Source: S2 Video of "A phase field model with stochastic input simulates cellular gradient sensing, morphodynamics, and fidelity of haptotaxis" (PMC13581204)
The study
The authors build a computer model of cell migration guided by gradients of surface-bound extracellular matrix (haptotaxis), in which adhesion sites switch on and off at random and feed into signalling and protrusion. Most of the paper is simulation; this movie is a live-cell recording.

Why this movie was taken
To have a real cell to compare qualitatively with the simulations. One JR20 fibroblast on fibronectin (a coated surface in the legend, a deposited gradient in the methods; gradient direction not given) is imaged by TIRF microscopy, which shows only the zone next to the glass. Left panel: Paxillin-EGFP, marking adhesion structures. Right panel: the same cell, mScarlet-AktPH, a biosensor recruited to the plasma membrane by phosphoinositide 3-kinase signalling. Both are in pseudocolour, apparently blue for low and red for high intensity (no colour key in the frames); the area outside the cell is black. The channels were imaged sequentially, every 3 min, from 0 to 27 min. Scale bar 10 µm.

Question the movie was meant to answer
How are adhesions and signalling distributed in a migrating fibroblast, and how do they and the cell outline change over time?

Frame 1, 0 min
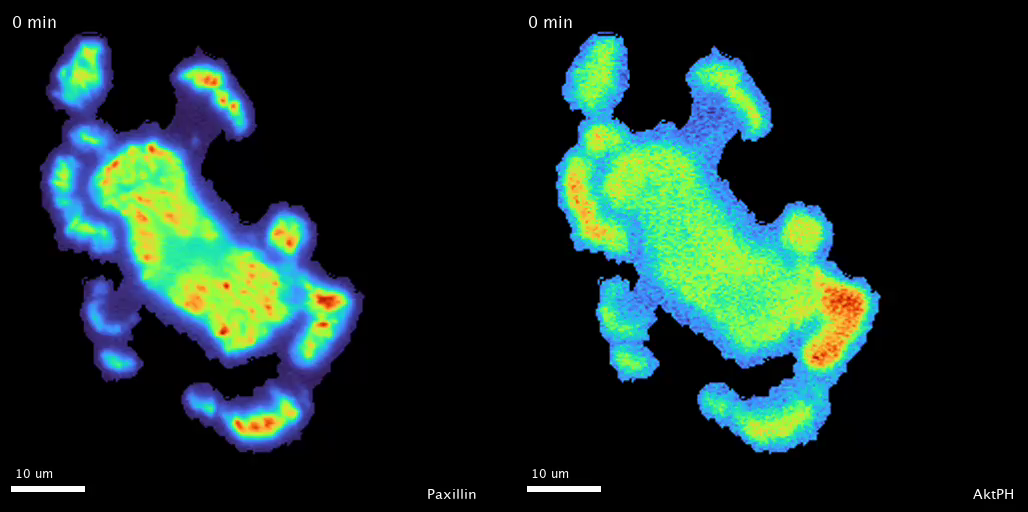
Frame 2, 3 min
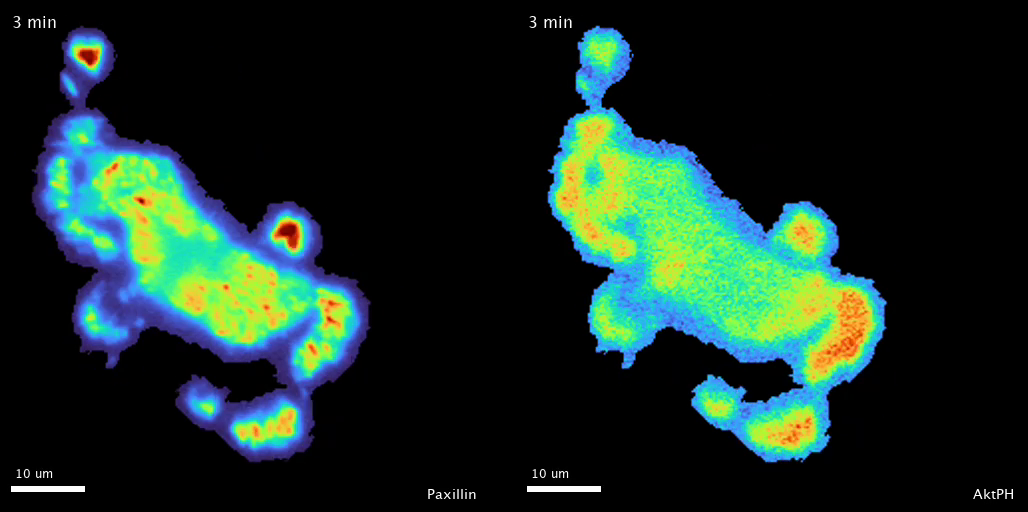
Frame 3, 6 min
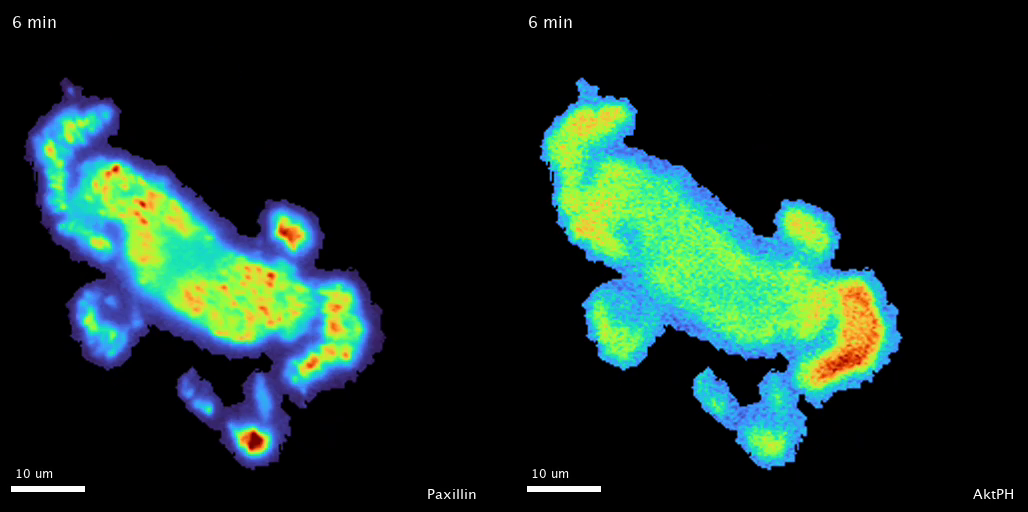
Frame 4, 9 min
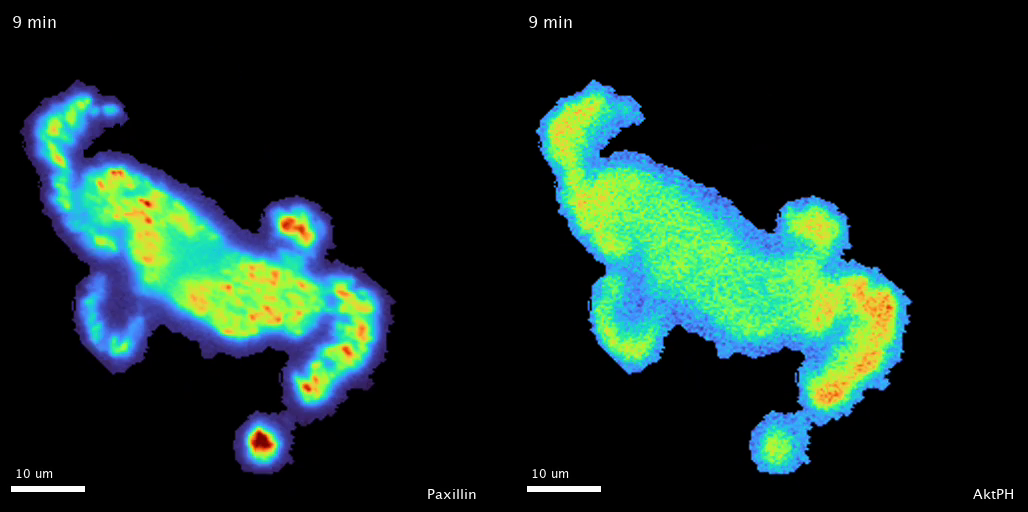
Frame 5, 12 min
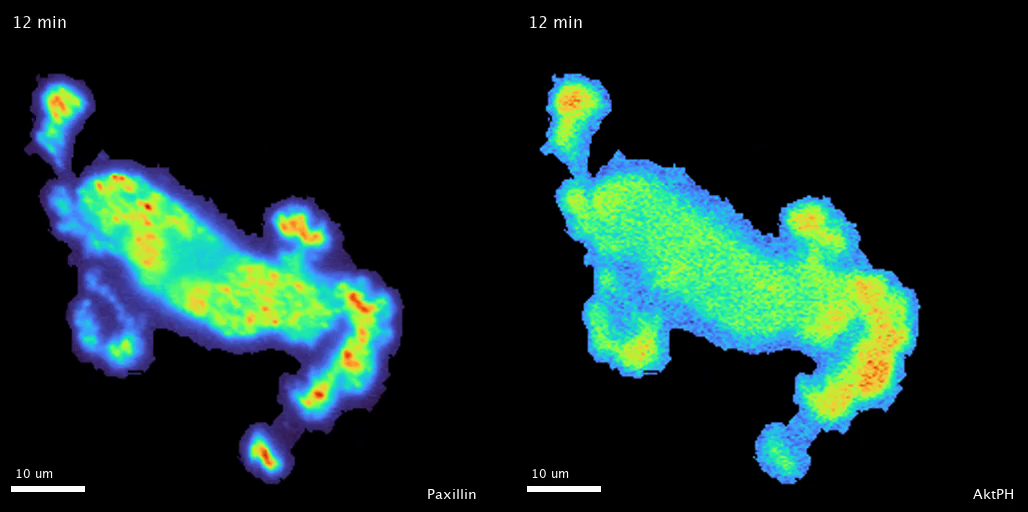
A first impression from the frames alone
The PI3K signal seems to travel sideways along the front to the arm tip, then reappears at the shoulder. Seen: AktPH is strong at the shoulder and lower arm at 0 min, peaks in the lower arm at 6 min, breaks into patches at 9 min, lies in the arm at 12 min and is strongest at the tip at 15 min. At 18 min the shoulder brightens again while the tip stays high. From 21 min the tip fades and draws back. Known: PI3K-dependent branching and pivoting of protrusions is described in fibroblasts. Inference: this looks like a lateral wave or pivot that ends at the arm tip and is followed by a new focus. Independent flickering patches could look the same at 3-min sampling.

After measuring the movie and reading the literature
Signalling hot spots shift along one growing lobe
In one lobe of one crawling fibroblast the brightest PI3K-signalling patch shifts between shoulder, middle and tip, but ten snapshots three minutes apart do not establish that anything travels, and what sets its position along the lobe is unknown.

The tests that would settle a travelling wave, namely faster sampling, PI3K inhibition and a neutral membrane marker, cannot be run on this movie. It shows one lobe of one cell in ten frames.

What is seen is real. I converted the pseudocolour back to numbers, and AktPH is unsaturated. The brightest point lies at the shoulder at 0 min, in mid-arm at 3 min, in the lower arm at 6 min, is shared by shoulder and tip at 9 min, returns to mid-arm at 12 min, sits at the tip at 15 min, and is at tip and shoulder together at 18 min. Added pixel noise leaves 6 of these 7 frames unchanged; 9 min is a tie. A tip focus is already present at 0 and 9 min, so this is not one passage to the tip.

The wave reading is not supported. A diagonal band in frames 1-7 exceeds its time-shuffled limit in only 1 of 4 versions of the test, and 1 of 8 rank tests reaches p<0.05. The two apparent sweeps suggest a third, with mid-arm bright at 21 min and tip at 24 min; neither is seen. In the authors' simulations, whose adhesion sites switch at random, 23% and 41% of comparable windows also beat their shuffled limit. In favour of travel, the one-way asymmetry of the real band (0.62) was reached in 0 of 152 simulation windows, though these followed the whole circumference and the frame time was inferred. A regular wave through the whole movie would have been detected in idealised tests; two irregular sweeps cannot be excluded.

My own first explanation also failed in part. At fixed edge depth, newly covered membrane carries 12-24% more AktPH than older membrane in 6 of 6 testable frames, while paxillin does not. That explains a bright young margin. It does not explain the sideways shift: recency along the lobe predicted the bright position in 0 of 8 frames, and correlation with preceding edge advance was positive in 4 of 8 intervals and negative in 4. The best remaining account is several patches that rise and fade within the young margin. Their lifetime and cause are untested, and glass contact could contribute.

The source text describes signalling in protruding regions and correlated changes between regions, with no lateral travel in the passages read. Its Fig 2 could not be viewed. Lateral lamellipodial waves and PI3K-stabilised fibroblast protrusions are known (PMC3914813); the closest paper, Welf et al. 2012, could not be opened.

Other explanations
1) A true lateral wave re-entering about every 9 min (about 17%). For: two shoulder-to-tip sequences (0-6 and 9-15 min); ridge band score in frames 1-7 is 0.54 against a shuffled limit of 0.49, asymmetry 0.62, no such band in paxillin; 0 of 152 overlapping 7-frame windows from the simulations had that asymmetry. Against: only 1 of 4 band tests passes (outer band frames 1-7: 0.30 vs 0.39; ten frames: 0.29 vs 0.31 and 0.15 vs 0.30), and 1 of 8 rank tests reaches p<0.05 (0.049); the window was picked after seeing the movie; the third sweep is missing. The score finds 100% of simulated regular waves and flags 11% of independent-patch runs.

2) Patches placed by local protrusion (about 10%). Tested and largely failed along the lobe (0 of 8); only the young-margin effect stands.

3) Optical cause, such as glass contact or membrane thickness in TIRF (about 10%). Bleaching or scaling cannot move a maximum within a frame, and AktPH-paxillin pixel r is only 0.31-0.65. With no neutral marker, contact cannot be excluded, and the excess in young membrane could be thin, close-apposed lamella.

Remainder about 3%.

Comparison with the model: in two simulation movies, whose adhesion sites switch at random, 7-frame windows at about 3 min beat their own shuffled limit in 23% (n=78, S1) and 41% (n=74, S3), so a band score above the limit is not specific to a wave. Caveats: time per frame was inferred from 10,000 steps of about 2 s, windows overlap, and the whole circumference was used instead of one lobe.

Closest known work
Nearest opened: PMC3914813 (opened at passages). Same: it reviews lateral waves and bulges travelling along lamellipodium edges, and reports from Welf et al. 2012 that PI3K signalling stabilises fibroblast protrusions without being needed to start them. Different: an actin model, no AktPH sequence along a lobe. What is left as new is only the order of AktPH bright zones in one lobe.

PMC13581204 (source, opened): same movie; lateral order not described in the text read.
PMC3317800 (Welf et al. 2012): could not be opened; known from title and citation; probably the true closest work, so novelty is uncertain.
PMC7380942 (opened at passages): propagating RhoA/Rac1 waves; other molecules.
PMC4766498 (opened; search for lateral, propagation, PI3K gave no match): GTPase timing at fibroblast edges.
PMC11079865, PMC8479871 (search abstracts only): PIP3 waves guided by curvature in Dictyostelium.

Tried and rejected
Protrusion as the cause of lateral position: 0 of 8 frames beat a shift test; withdrawn as the main explanation. Lab-fixed spots: chosen at AktPH peaks, so biased, not relied on. Age curve without depth control: mixes age with edge depth, replaced by the fixed-depth count. Outer-margin kymograph: misses the bright ridge at 15 min, kept as a sensitivity check. Centre of mass: no trend over 10 frames (rho -0.26). Free-lag cross-correlation: lags flip sign or hit the limit. Paxillin as a neutral marker: unsuitable.

